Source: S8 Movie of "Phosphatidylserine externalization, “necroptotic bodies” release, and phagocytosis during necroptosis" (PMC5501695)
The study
The authors induce apoptosis or necroptosis (a caspase-independent death requiring RIPK3 and MLKL) in several cultured cell types and examine phosphatidylserine (PS) on the cell surface and plasma membrane permeability.

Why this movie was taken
It is one of a HaCaT (human keratinocyte line) set comprising untreated cells, TS (TNFα + SMAC mimetic), TSZ (TS + the pan-caspase inhibitor zVAD), and TSZ with one of three inhibitors. Here the cells receive TSZ plus Nec-1s, a RIPK1 inhibitor. Cells were seeded overnight at 30,000 per well in a 96-well plate. Annexin V-FITC (green) binds accessible PS; propidium iodide (PI, shown red) is a cell-impermeant nucleic acid dye that marks cells with lost membrane integrity. Both dyes are in the medium throughout. Single panel: fluorescence over a transmitted-light image, IncuCyte ZOOM. One image every 30–45 min, 16 frames; exact times are not given. No clock or scale bar is visible. The broad green/orange haze towards the edges is background, not cell labelling.

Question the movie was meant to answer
With the RIPK1 inhibitor present, do cells become annexin V- or PI-positive over time, how many, and when does each signal appear?

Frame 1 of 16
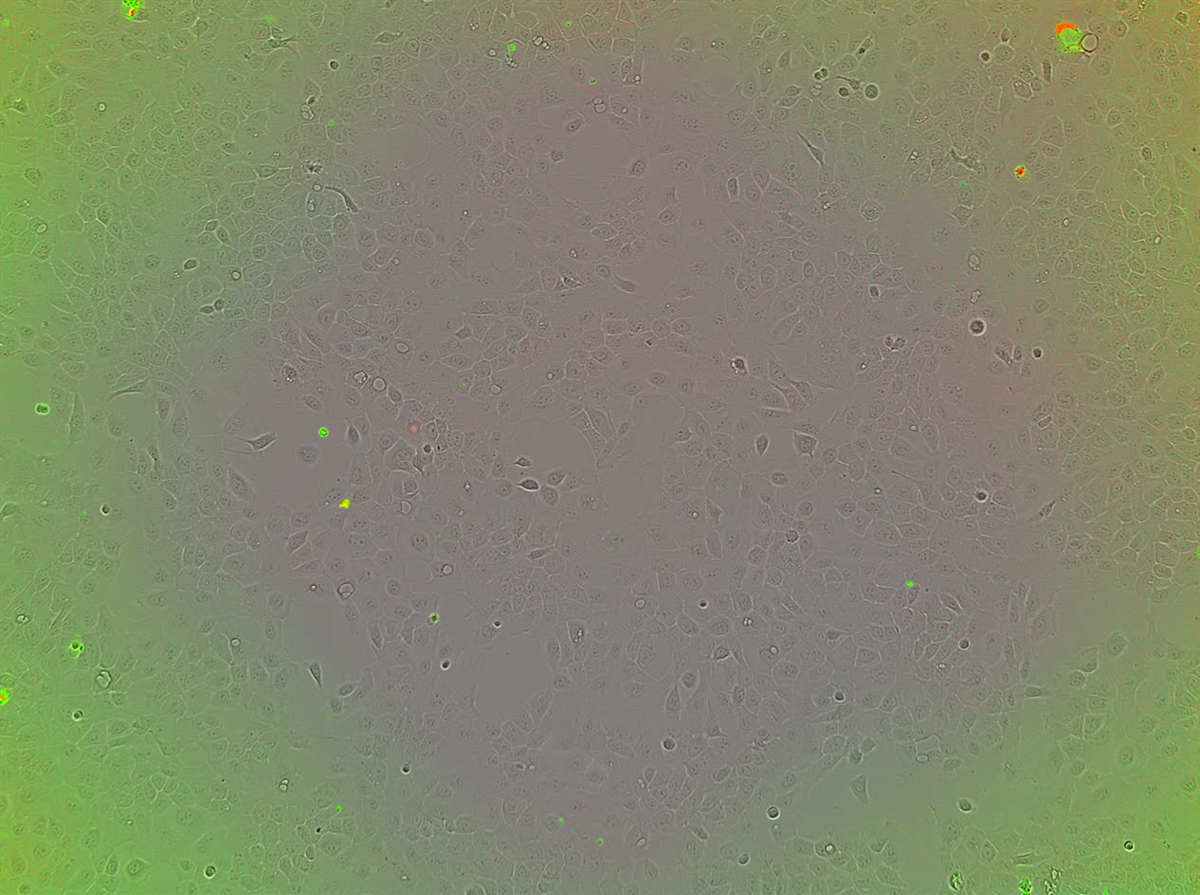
The HaCaT keratinocytes here form an epithelial sheet that is still closing: most are flat, polygonal and joined along their borders, with nuclei and nucleoli visible, and a few spindle-shaped cells edge the remaining gaps. A living cell keeps PS on the inner leaflet of its plasma membrane, hidden from annexin V, and its intact membrane excludes PI.

TSZ is designed to break this state. From other work, TNFα engages TNFR1, the SMAC mimetic depletes cIAPs so that RIPK1 is freed to signal death, and zVAD blocks caspase-8, which would otherwise drive apoptosis and restrain necroptosis. RIPK1 then activates RIPK3, which phosphorylates MLKL, and MLKL permeabilises the plasma membrane. Nec-1s inhibits RIPK1 kinase activity at the top of this chain, so the test is whether the sheet stays unlabelled.

At the start nearly all of the cells, many hundreds, bind no annexin V and admit no PI. About 20 scattered cells or fragments bind annexin V, nearly half of them only specks, and a handful carry PI as well. Most are small, rounded or shrunken, so they are probably debris and background death from plating, although very early treatment-induced death cannot be excluded. Unlabelled round cells may be dividing or loosely attached. These set the baseline for later counts.

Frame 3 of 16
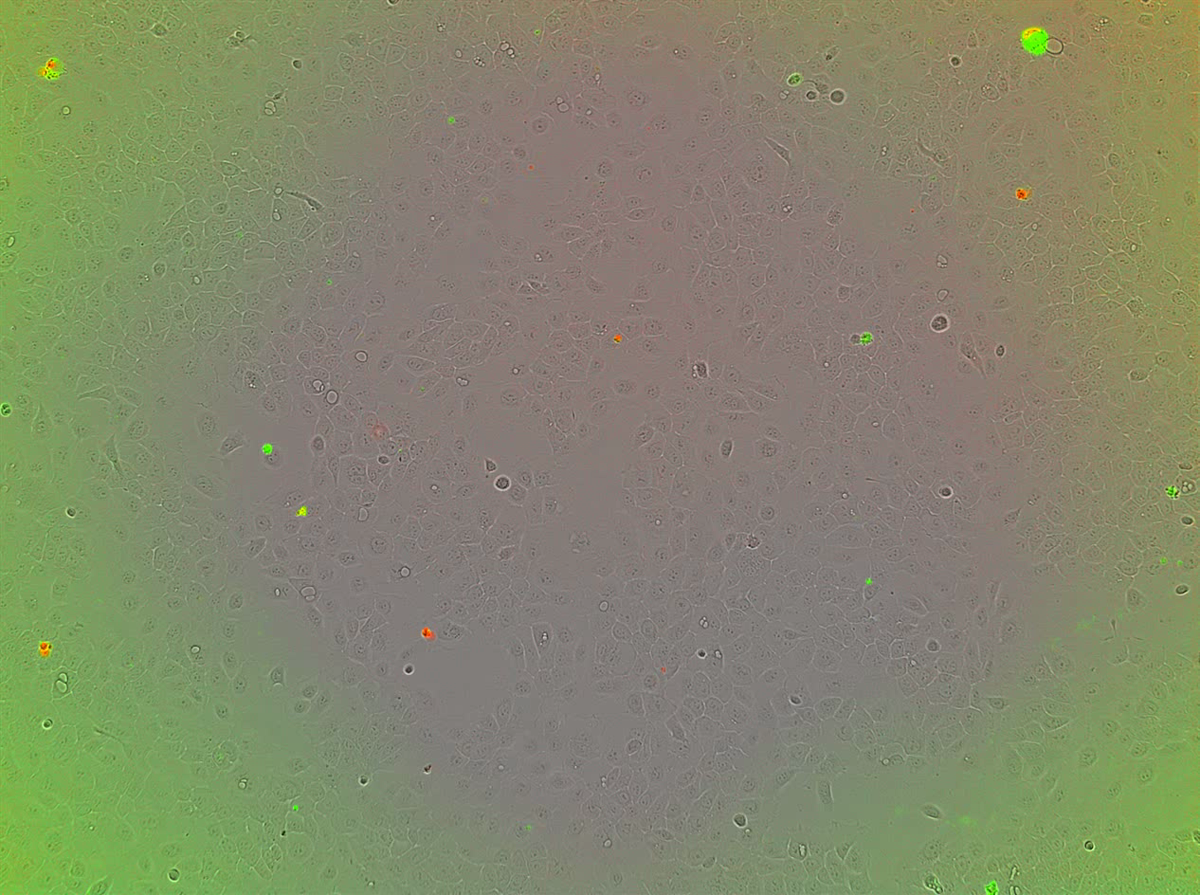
The keratinocyte sheet stays alive over these two intervals. The first two images are nearly identical, so they were probably taken close together and most of the change belongs to the second interval. Nearly all of the flat, joined cells still hide PS and exclude PI, and several spindle-shaped cells have flattened toward the gaps, as healthy spreading cells do. One dark, contracted cell has become round and remains unlabelled; it may be entering mitosis, but loosening or early death is possible.

The scattered dying cells move further along. A rounded cell that bound only annexin V at its rim now also admits PI, so its membrane failed after PS became accessible. A second small, mobile body appears to go from mostly annexin V to strongly PI-positive, though its drift makes its identity less certain. At least two previously unlabelled cells, one right of the centre and one near the right edge, now bind annexin V.

These few events fit background death; a small Nec-1s-resistant fraction is possible. No wave of necroptosis is visible, as expected if RIPK1 is blocked, but it is too early to show protection: in the companion movie of TSZ without an inhibitor, labelling has hardly risen by this point either.

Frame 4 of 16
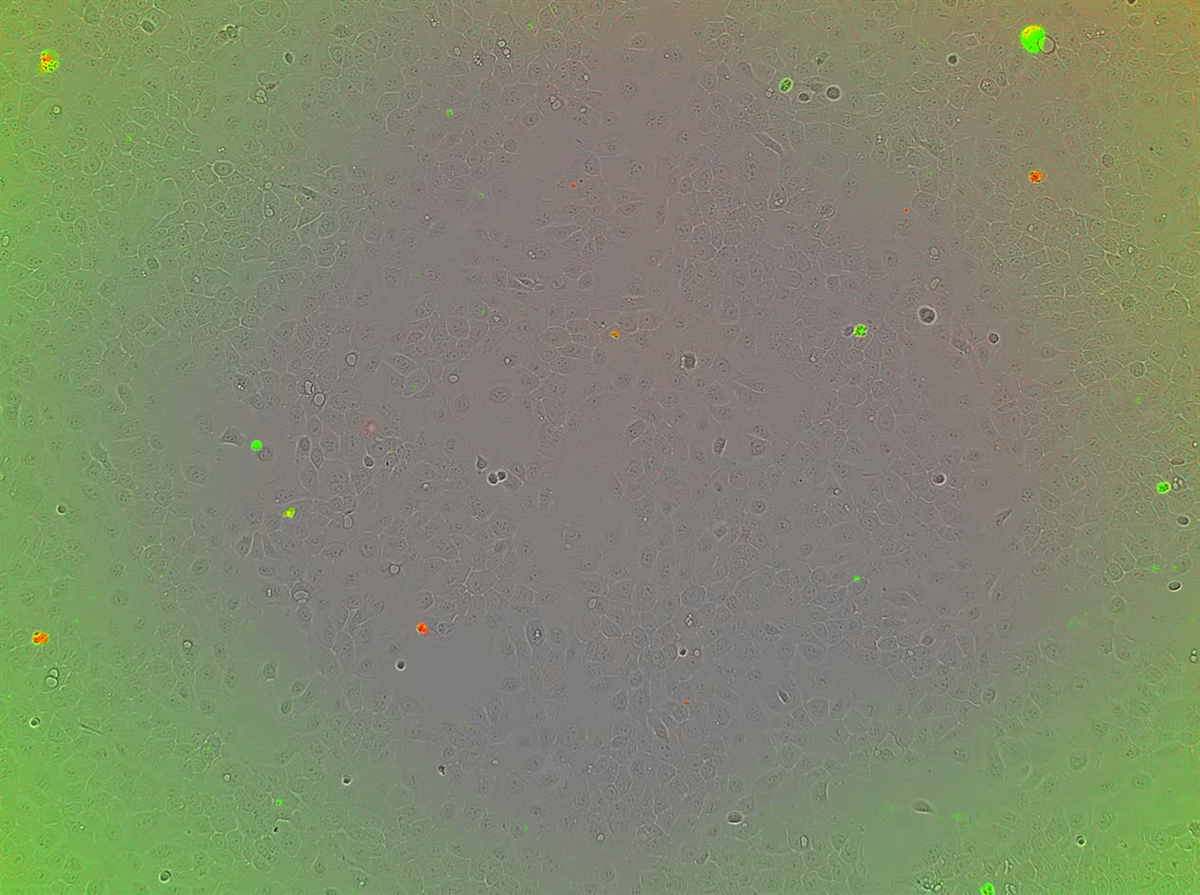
The TSZ-treated sheet stays viable with RIPK1 inhibited, and at least one keratinocyte appears to have divided. A bright-rimmed round cell in the gap left of the centre is replaced by two smaller, touching round cells, both free of annexin V and PI, as expected just after cytokinesis. Some unlabelled rounding therefore probably reflects mitosis rather than death. Another round cell to its right remains unlabelled and has not divided, while a dark, knobbly cell has become more compact, so its fate is still open.

Death stays sporadic. Several annexin V-positive cells still show no clear PI, so they expose PS while their membranes hold for at least one more interval. One at the right side of the sheet binds annexin V more strongly. A granular, contracted cell right of and below the centre now gives a very faint, diffuse PI-like signal without annexin V; it barely exceeds background, so it needs to persist or grow to count as lost membrane integrity. No necroptotic wave has begun.

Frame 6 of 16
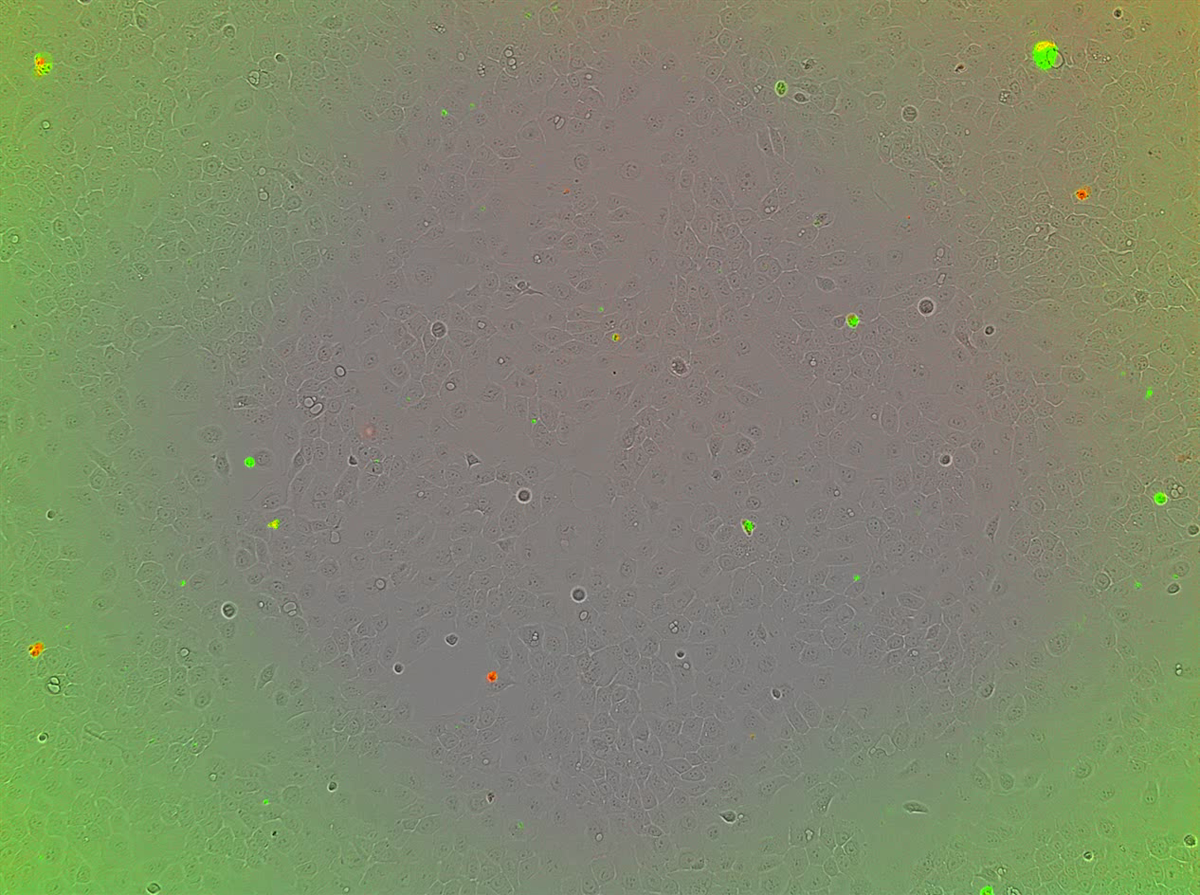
The sheet stays almost entirely PS-hidden and PI-excluding under TSZ with RIPK1 inhibited, while a few cells die individually. One keratinocyte right of and below the centre rounds up and becomes strongly annexin V-positive within one interval, then contracts further without a clear PI signal. It lies exactly where the granular cell with very faint PI-like signal was, so it is almost certainly the same cell; PS exposure is its first unambiguous sign of death, and so far its membrane holds.

Another cell, annexin V-positive for several frames, now shows a small PI-like spot, probably the start of permeabilisation after PS exposure. Two other long-standing annexin V-positive cells still exclude PI, so the delay varies between cells. A dark, contracted cell at the right edge carries a weak PI-like signal with no annexin V and is worth following.

Proliferation continues. The two touching cells in the left-central gap have flattened side by side as joined daughters, which confirms the division. The larger round cell now next to them is a previously flat neighbour that has rounded up, unlabelled, and is probably entering mitosis itself. Other new round cells also carry neither label. Death remains scattered, with no spreading necroptotic wave.

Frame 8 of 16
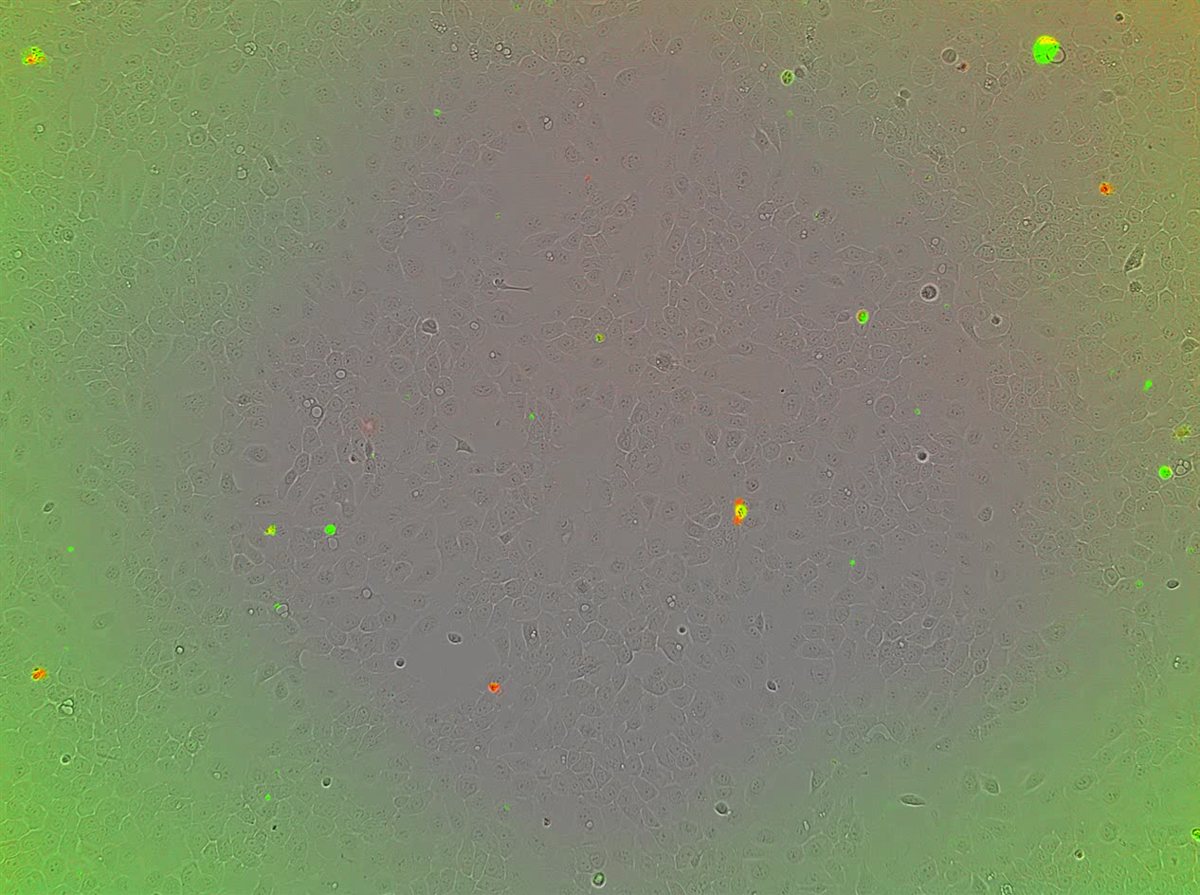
The keratinocyte that rounded up and exposed PS below and right of the centre now loses membrane integrity. It still bound annexin V with no clear PI one image ago, and now PI enters its body and also marks material on two sides of it, probably leaked nucleic acid or ruptured blebs. PS exposure thus led strong PI entry by at least two intervals, an hour or more. That order alone cannot separate secondary lysis after residual apoptosis from necroptosis escaping Nec-1s, since in other work both can expose PS first (PMC6551822).

The delay still varies: the annexin V-positive cell near the right edge excludes PI, and the one with a PI-like spot has barely advanced. The dark cell above the former, weakly PI-like for several images, has become granular and now binds annexin V too, so here a faint PI-like signal came before visible PS exposure.

The rest of the sheet stays PS-hidden and impermeable. A round cell at left became two touching unlabelled cells, then was no longer round, and the round cell in the left-central gap likewise gave two touching cells that flattened, probably both divisions with respreading. About halfway through, deaths remain isolated, consistent with RIPK1 blockade.

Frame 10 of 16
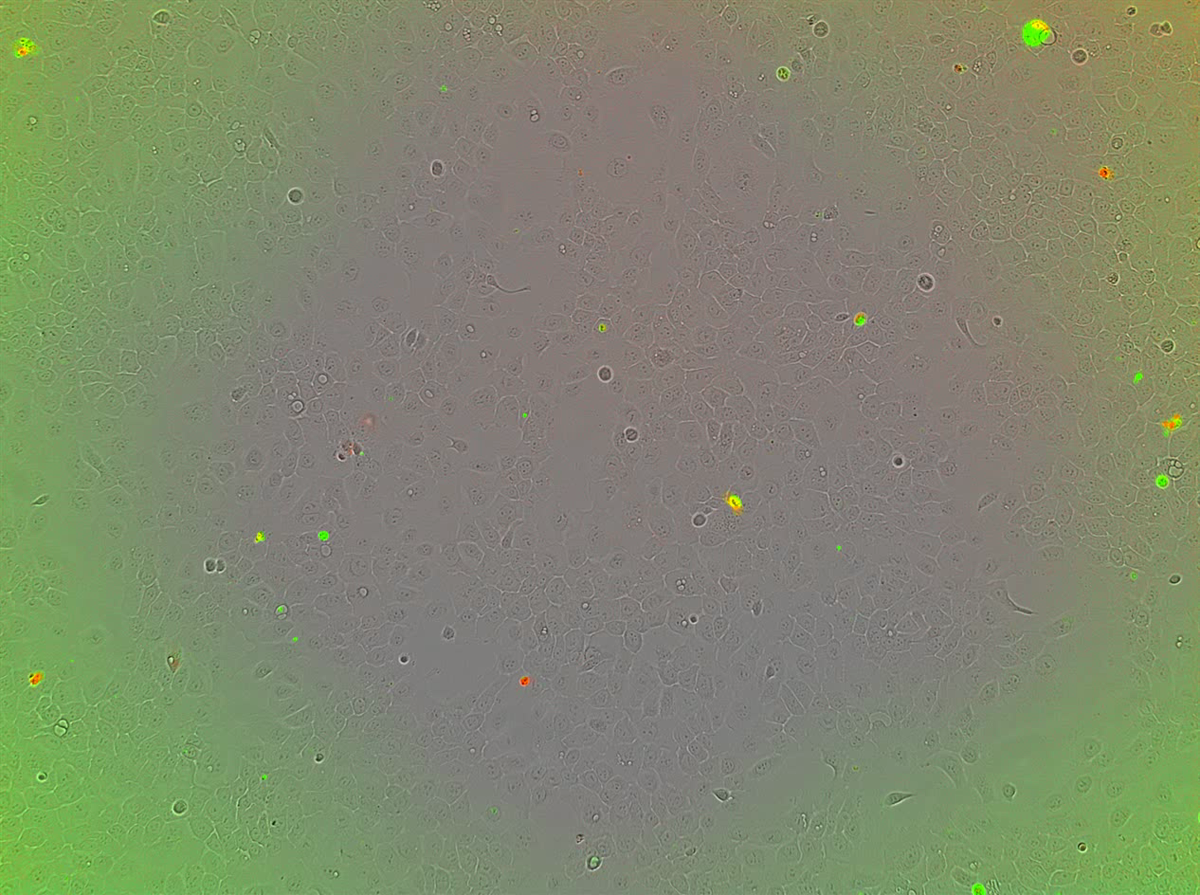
The sheet keeps proliferating under TSZ with RIPK1 inhibited, which argues that most cells are healthy as well as intact. At the left, a keratinocyte rounds up and is then replaced by two touching round cells, all without annexin V or PI, as expected for mitosis and cytokinesis. Other unlabelled round cells appear around the centre and upper left, probably also mitotic, though their divisions are not seen.

The cells already dying continue toward lysis. The granular body near the right edge gains a much stronger PI signal within one interval and keeps it. The annexin V-positive cell right of centre, where PI had barely advanced, now shows PI over part of its body, so its membrane is probably failing slowly. Its neighbour near the right edge still excludes PI. The lysed cell below centre has compacted, with less PI-positive material around it.

Annexin V newly seen at the bottom edge may have drifted into view. Two faint PI spots at left are uncertain. No necroptotic wave is visible.

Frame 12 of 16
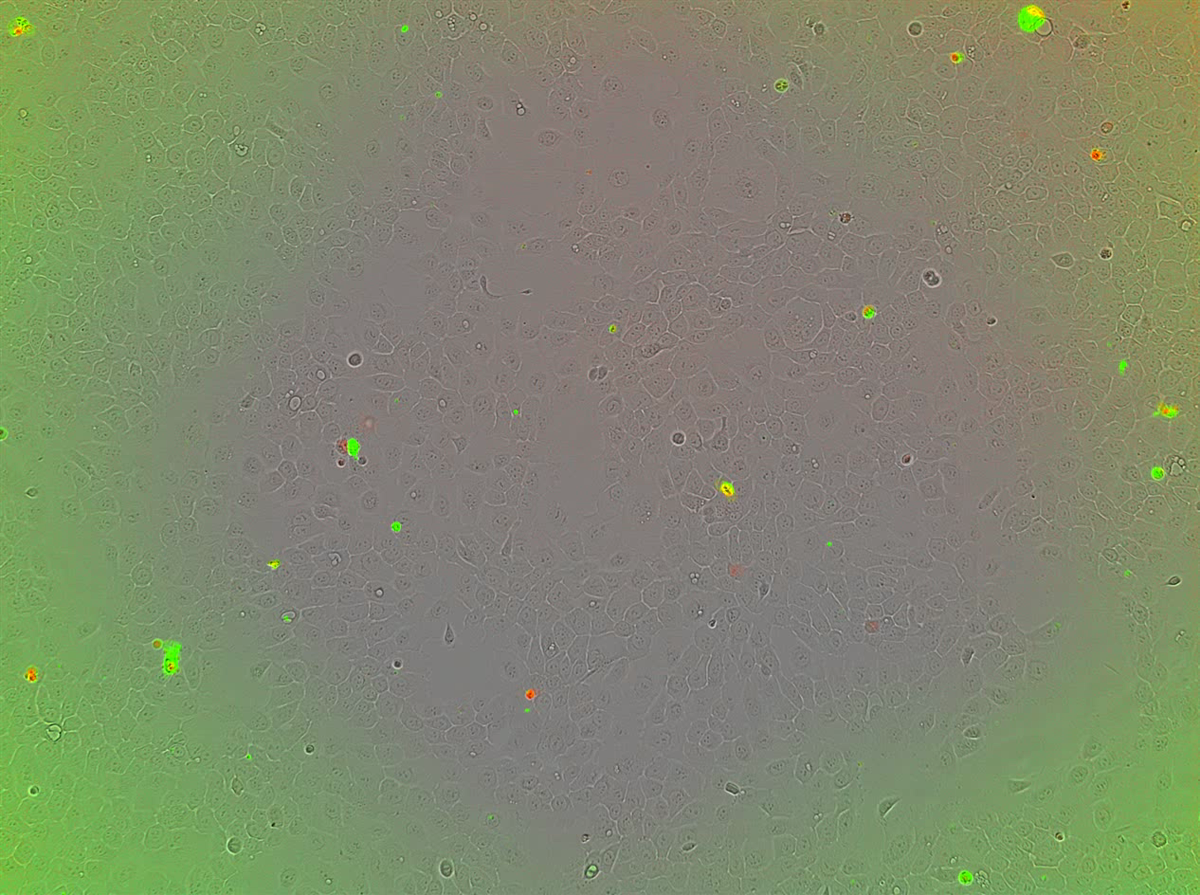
Two more keratinocytes expose PS at the left of the sheet, yet death stays isolated. The first, beside a small PI-positive body, becomes annexin V-bright within one interval and brighter in the next, with no clear PI of its own, so its membrane still holds. The second, a spindle-shaped cell, carried one of the faint PI-like spots called uncertain last time, so that spot now looks meaningful. It then binds annexin V around its rim and over spreading material, probably blebs or membrane fragments, with PI inside. Here weak PI preceded visible annexin V, which could mean early leakiness, or an adhering or engulfed PI-stained fragment. Two new faint PI spots below and right of centre need the same follow-up.

Meanwhile two unlabelled round cells near the centre become touching pairs, then start to flatten, and the earlier left pair has also lost its rounded form. These are probably completed divisions, so most of the sheet remains viable and cycling, consistent with RIPK1 blockade. The annexin V-positive cell near the right edge still excludes PI.

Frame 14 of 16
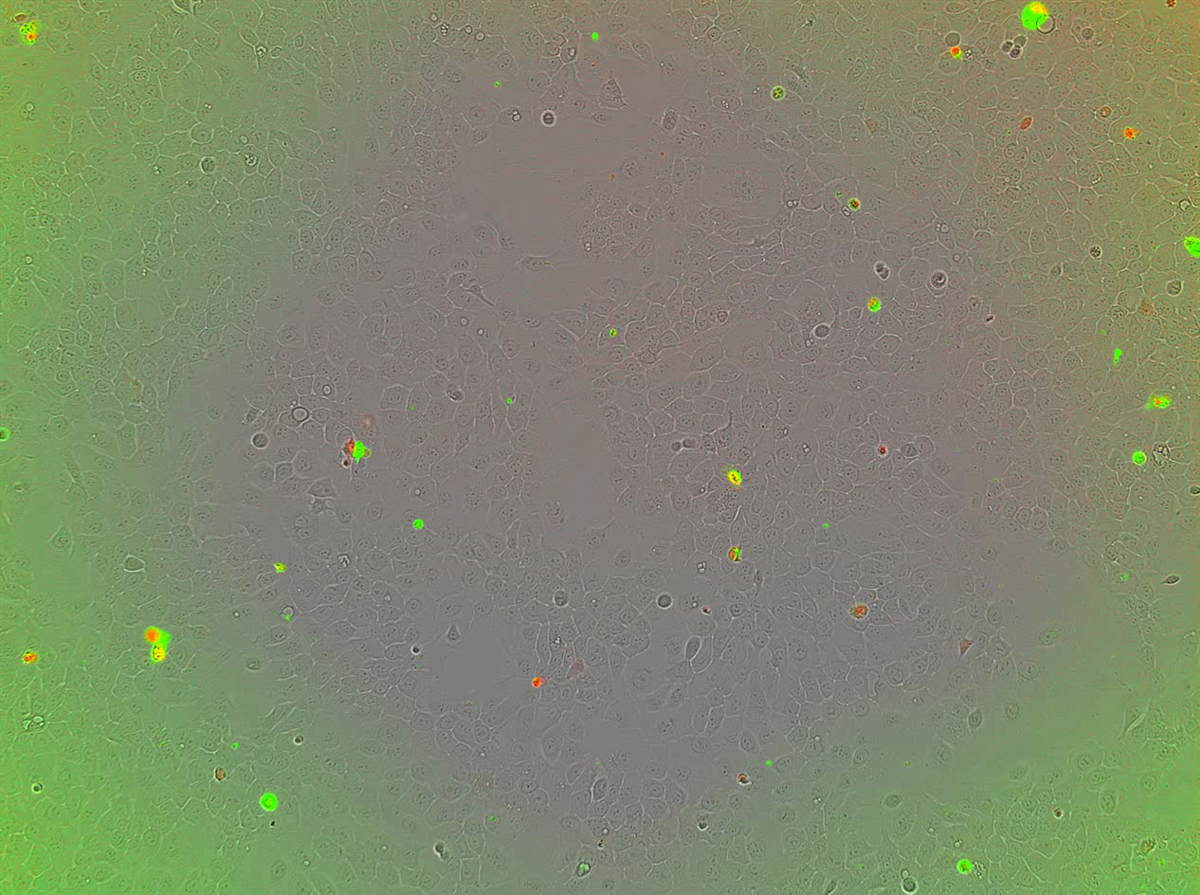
Death begins to accumulate faster, and an unusual order of labelling recurs. Labelled cells or fragments rise from roughly 27 to nearly 40 over these two intervals, mostly through added PI-like signal. The two faint PI spots below and right of centre sat in flat or just-contracting cells without annexin V and persisted for an interval. Both cells have now contracted into granular bodies with stronger PI, and the one nearer the centre clearly binds annexin V too. A dark round cell toward the upper right follows the same order, with weak PI-like signal first and an annexin V rim now. Weak PI before PS exposure could mean slight early leakiness, though autofluorescence of a condensing cell is an alternative this overlay cannot exclude. Several further cells at right and below the centre now carry a faint PI-like signal alone.

Other cells take the opposite order: a round cell at lower left binds annexin V first at its rim, then more brightly, without clear PI. In the left-hand cluster, a small body swells and fills with PI within one interval.

A round cell near the centre becomes an unlabelled pair, probably dividing. The deaths are scattered, with no spreading wave, and most of the sheet remains intact, consistent with RIPK1 blockade.

